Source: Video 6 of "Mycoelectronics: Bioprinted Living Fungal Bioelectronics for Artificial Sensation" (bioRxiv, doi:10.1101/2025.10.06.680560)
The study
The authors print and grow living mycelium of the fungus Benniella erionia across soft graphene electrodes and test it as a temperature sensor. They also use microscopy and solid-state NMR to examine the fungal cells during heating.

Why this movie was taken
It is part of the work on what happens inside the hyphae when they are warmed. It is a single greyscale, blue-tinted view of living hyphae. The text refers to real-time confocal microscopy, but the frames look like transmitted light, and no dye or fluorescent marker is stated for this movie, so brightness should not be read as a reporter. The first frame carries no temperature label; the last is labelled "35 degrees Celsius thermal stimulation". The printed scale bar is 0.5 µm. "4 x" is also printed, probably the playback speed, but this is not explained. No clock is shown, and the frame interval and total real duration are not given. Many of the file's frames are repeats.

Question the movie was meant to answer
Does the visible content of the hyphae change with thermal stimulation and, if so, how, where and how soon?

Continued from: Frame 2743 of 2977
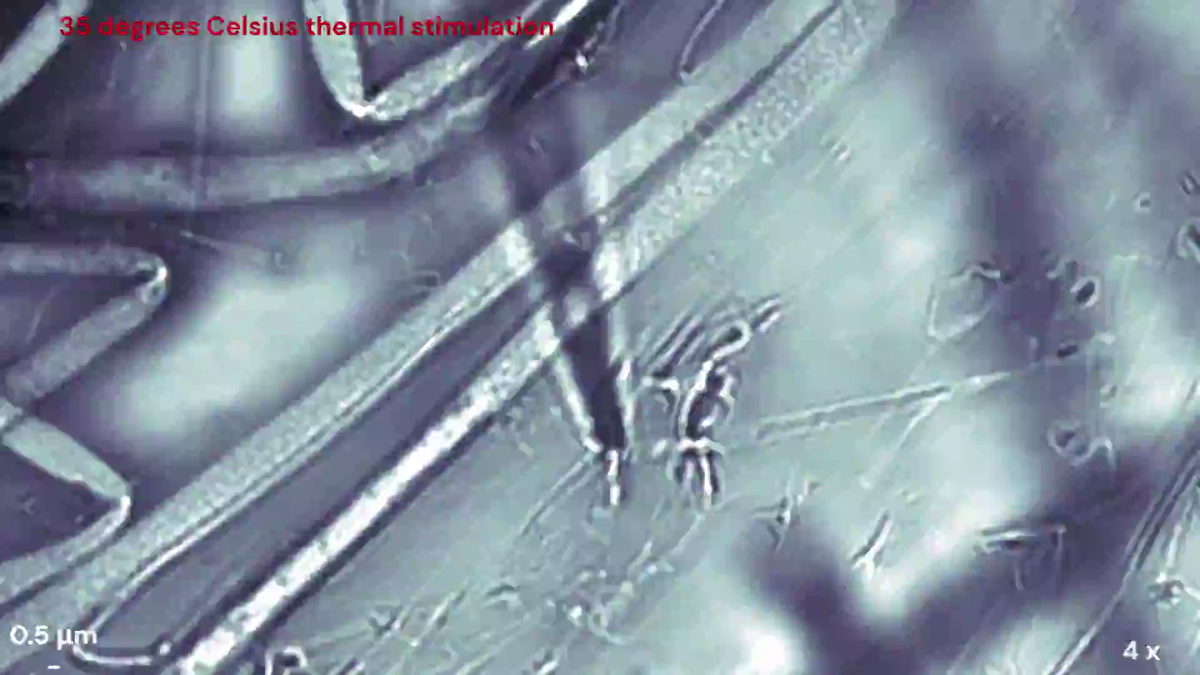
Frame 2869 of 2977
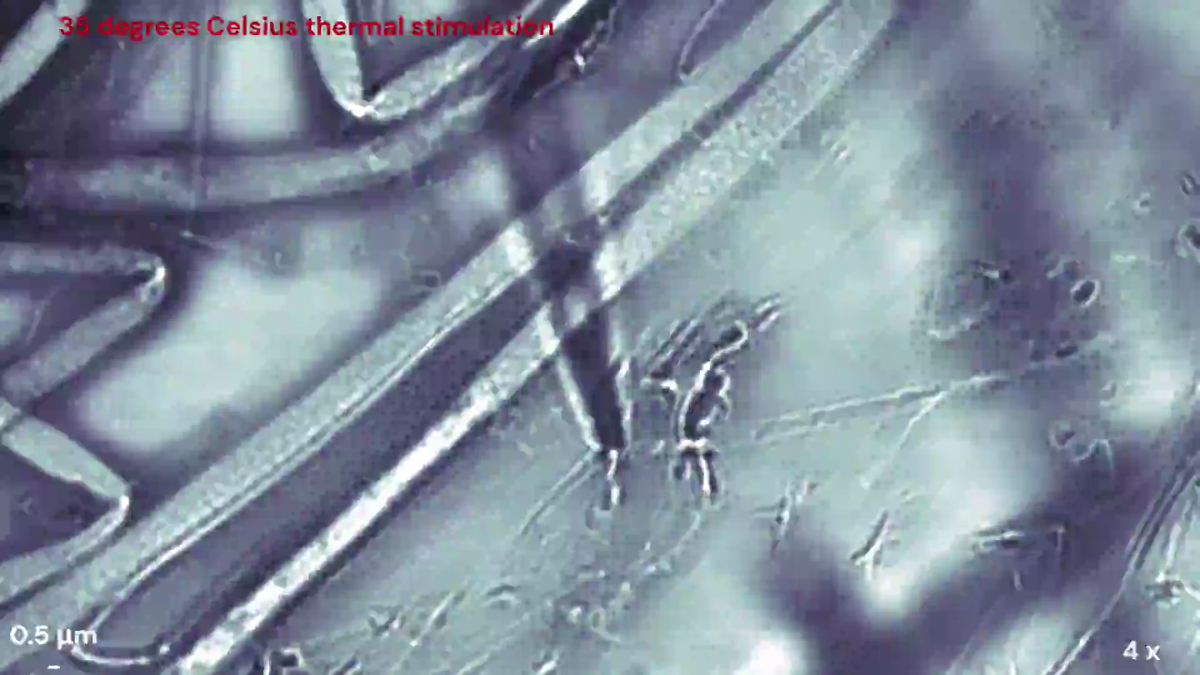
The hyphae stay continuous and filled under 35 °C stimulation, while the slow change in the medium around them continues. The bright patch between the hairpin bend and the first parallel hypha spreads steadily toward the bend and gains a firmer edge, yet the bordering walls show no breach. A separate gap beyond the gently curved hypha brightens over the same period, while the space inside the hairpin stays dark. Leakage from one cell would not readily do this. A liquid film thinning first where hyphae lie far apart, or a slow focus drift, is more likely.

The first hypha looks almost smooth, with only faint fine texture. In the far stretch of the second, the granules that had been sliding soften further and show no clear displacement, so the directed movement has either stopped or become impossible to see. Loops in the medium lose only a little contrast, so image loss alone is a weak explanation; defocus, or a refractive change at the hyphal surface, fits better than droplets dissolving.

No collapse or fusion of compartments is visible, but with so little internal contrast their absence is not well tested.

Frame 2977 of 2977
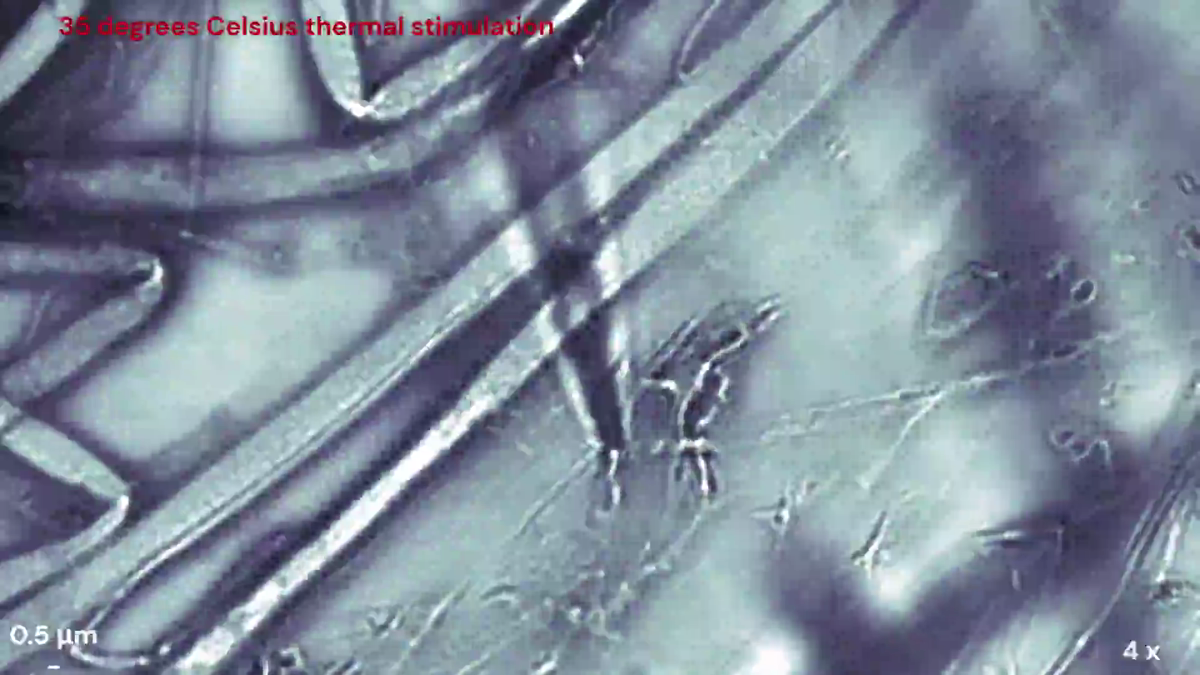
The medium around the hyphae keeps changing under 35 °C stimulation, now in the narrow gap between the two parallel hyphae. That gap stays dark at first, then faint bright spots appear and merge into elongated patches that lengthen quickly, while a dark margin remains along each wall. The wider gap beside the hairpin bend brightened earlier. This wide-to-narrow order would fit a warming liquid film that thins and draws back into menisci against the hyphae. Drying is a guess; focus drift clearly contributes to this movie but explains such local, staggered onset less well. No wall breach is visible, so leakage remains unlikely.

In the far stretch of the second hypha, the remaining granules fade to a smoother texture while loops in the medium stay distinct. Small droplets or vacuoles could have moved or dispersed, but defocus, or stronger bending of light at a hypha left standing out of a thinner film, could erase such faint texture. The hyphae end the movie continuous, without visible collapse. Their contents are now too smooth to show whether the earlier sliding continues, and no vacuole has been seen to fuse with another.

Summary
Benniella erionia hyphae are pressurised, walled tubes, in relatives mostly lacking regular cross-walls. Before heating, refractile granules, probably including lipid droplets, filled them densely. The far stretch of the second parallel hypha churned locally, while the first hypha's granules kept their order and crept along together very slowly.

The 35 °C label appears near frame 711. The creep stayed at baseline until about 1260. It then rose steadily in the first hypha: about twice baseline by 1386, four times by 1926 and six times by 2196. Its granules slid toward a shadowed crossing and had covered about two hyphal widths when the motion faded near 2470. From about 2350 to 2730 the far contents of the second hypha slid the opposite way, toward the same crossing.

The vacuole-like body stayed outlined until about 1400 and was lost by about 1800. Granule detail declined across several hyphae and was nearly gone by 2977. From about 2450 gaps in the medium brightened one after another. The whole field drifted slowly from the first frame, the hairpin bend somewhat more; the first hypha's width held while both its walls could be measured, to about 1930. Abrupt losses of detail, as at 2221, were image degradation.

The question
Partly. Hyphal contents move differently during the heating phase: directed sliding in both parallel hyphae, starting well after the label and strongest late. With no clock, the delay cannot be given in minutes. The file's title card calls this vacuolar fusion, but no two vacuoles are resolved merging; the one clear body loses its outline while focus is changing.

The movie does not show that heat caused the flow. A slower creep predates it, and there is no unheated control or cooling phase. Focus drift cannot make neighbouring hyphae's contents slide oppositely, but it is a likely cause of much of the smoothing, since a rod in the medium fades while debris loops sharpen.

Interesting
Contents converge on the crossing from both hyphae, and in the first they slow beyond it. Water or volume loss there could draw cytoplasm in; packing may tighten. Confidence that the contents slid is high, that pressure drove them moderate, that heat did low. Photoactivated or dyed organelles, tracked with and without heating, would test it.

The medium brightens first in wide gaps, later between the parallel hyphae. A drying film could do this, adding water stress to heat and hiding granules by bending light. Confidence is moderate that the surroundings changed, low that they dried. A sealed, humid chamber would separate heat from drying.

Neighbouring hyphae differed before heating, one evenly packed, one with large vacuole-like bodies, and they flowed at different times. They may differ in age or openness to flow; the meaning is a guess. Vacuole dye in z-stacks would also decide whether vacuoles fuse.

